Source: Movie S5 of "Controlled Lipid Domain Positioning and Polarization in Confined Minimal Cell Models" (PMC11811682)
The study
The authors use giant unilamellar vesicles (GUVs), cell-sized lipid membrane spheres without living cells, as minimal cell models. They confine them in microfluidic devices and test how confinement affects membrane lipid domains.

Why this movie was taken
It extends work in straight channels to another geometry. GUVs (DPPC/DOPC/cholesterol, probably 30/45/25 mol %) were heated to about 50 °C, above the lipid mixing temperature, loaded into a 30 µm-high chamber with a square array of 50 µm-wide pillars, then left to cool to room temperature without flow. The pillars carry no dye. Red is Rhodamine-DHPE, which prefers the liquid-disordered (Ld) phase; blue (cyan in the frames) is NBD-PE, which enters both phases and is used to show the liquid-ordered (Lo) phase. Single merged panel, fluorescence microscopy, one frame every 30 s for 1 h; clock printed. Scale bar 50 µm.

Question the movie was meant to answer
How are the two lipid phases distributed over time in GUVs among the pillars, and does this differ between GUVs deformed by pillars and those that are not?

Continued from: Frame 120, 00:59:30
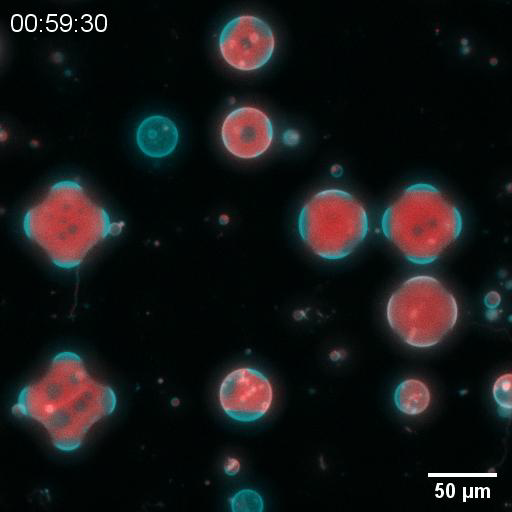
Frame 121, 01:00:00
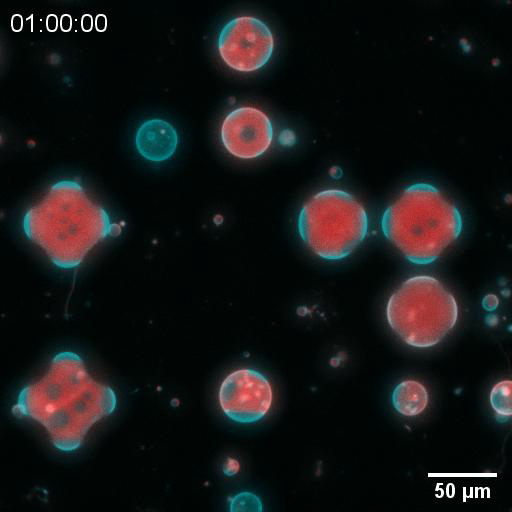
The system ends the hour demixed, with lipid placement following vesicle shape. Over these 30 s both stars and the pair's upper vesicle keep their NBD-rich caps in every lobe, and their face spots stay unmerged. The free vesicles keep Lo patches without fourfold order, and the bright spots inside the lower-middle one reshuffle while its broad cap holds. The nearly round trapped vesicle keeps its gap-facing caps and the extra rhodamine-poor patch on its lower-right, pillar-facing diagonal.

In vesicles that demix, strong pillar deformation thus gathers Lo membrane in the free lobes and leaves Ld on the faces and pillar-side flanks. Stiffness alone does not explain this, since stiffer Lo membrane is expected to prefer low curvature (PMC7474073) and the faces are flatter than the lobes. In straight channels filmed for the same study, Lo takes the rounded ends of Ld-rich vesicles but Ld takes them in Lo-rich ones, so the scarcer phase probably occupies the ends because the border there is short. The pair's lower vesicle remains smooth, so shape guides placement but composition probably decides whether phases separate.

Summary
These cell-free vesicles cool from a mixed bilayer into coexisting Lo and Ld membrane, while pillars press four flanks inward and leave four lobes in the gaps. In the first 6–8 min, the trapped vesicles relaxed to nearly fixed shapes. Their early pale lobe rims were an edge-on effect: rhodamine was bright there too, and the vesicle that never demixed kept the same rims.

Clear demixing came later and vesicle by vesicle: the upper-left star from about 11:00, the lower-left star at 14:30, the nearly round trapped vesicle and the small lower-right free one at 16:30, the lower-middle and topmost free ones at 17:00–18:00, the pair's upper vesicle at 19:00–19:30 and the upper central free one from about 20:00. Rhodamine-poor spots then became fewer and larger, partly by mergers that can be seen: a face spot entered a lobe cap at 29:30–31:00 in the lower-left star and at about 37:00 in the pair's upper vesicle, and two face spots fused at 38:30–39:00. One lobe at a time, from about 24:30 to 58:00, caps lost their rhodamine-bright rims and gained straight borders, probably as Lo membrane spread over the whole lobe. Some spots stayed on the faces, so separation was incomplete. The pair's lower vesicle never visibly demixed.

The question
The movie answers this clearly for placement and only partly for cause. In strongly indented vesicles that demix, NBD-rich Lo membrane collects in the gap-facing lobes, while rhodamine-rich Ld membrane covers the faces and pillar-side flanks (34:30 and 60:00). By the end, the dye balance differs about four- to sixfold between lobe and flank rims, against about 1.2-fold in the vesicle that stayed mixed. Undeformed vesicles lack this fourfold order: the upper central and topmost ones keep a spot near the centre of the face plus rim patches, and the lower-middle one has a one-sided cap. The nearly round trapped vesicle is intermediate: its Lo patches first sat largely on pillar-facing diagonals, most later moved to gaps, and one stayed on a diagonal to the end. Few vesicles are compared, they differ in size, and curvature, tension and wall contact are not separated.

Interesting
1. Lo caps occupy curved lobes although the faces are flatter. Stiffer Lo membrane is expected to favour low curvature (PMC7474073), so bending stiffness alone predicts the opposite. In straight channels filmed for the same study, Lo takes the rounded ends of Ld-rich vesicles and Ld takes them in Lo-rich ones. The minority phase therefore seems to fill the ends, probably because a border across a narrow lobe is short; wall contact may also matter. Placement is well supported, cause is moderately so. Confocal 3D shapes, an energy model, and Lo-rich vesicles among pillars would test it.

2. Several Lo spots on the faces stay unmerged to 60:00. In the upper-left star the count falls only from about eight to six between 22:30 and 52:00, and the largest spot shifts by no more than about 2 µm from 17:00 on. In the lower-left star, spots lie on both sides of a bright diagonal fold and none is seen to cross it. Repulsion, friction at the nearby ceiling and floor, folds or location on opposite faces could explain this. Persistence is clear, mechanism uncertain. Confocal stacks and spot tracking at different chamber heights would distinguish them.

3. Vesicles demix up to about 9 min apart, free and trapped ones in overlapping times, and one trapped vesicle never does. Composition probably varies between vesicles, though tension or dye content could contribute. I am confident in the spread and moderately so in the cause. Repeated heating and cooling with a measured temperature would show whether each vesicle keeps its own transition point.

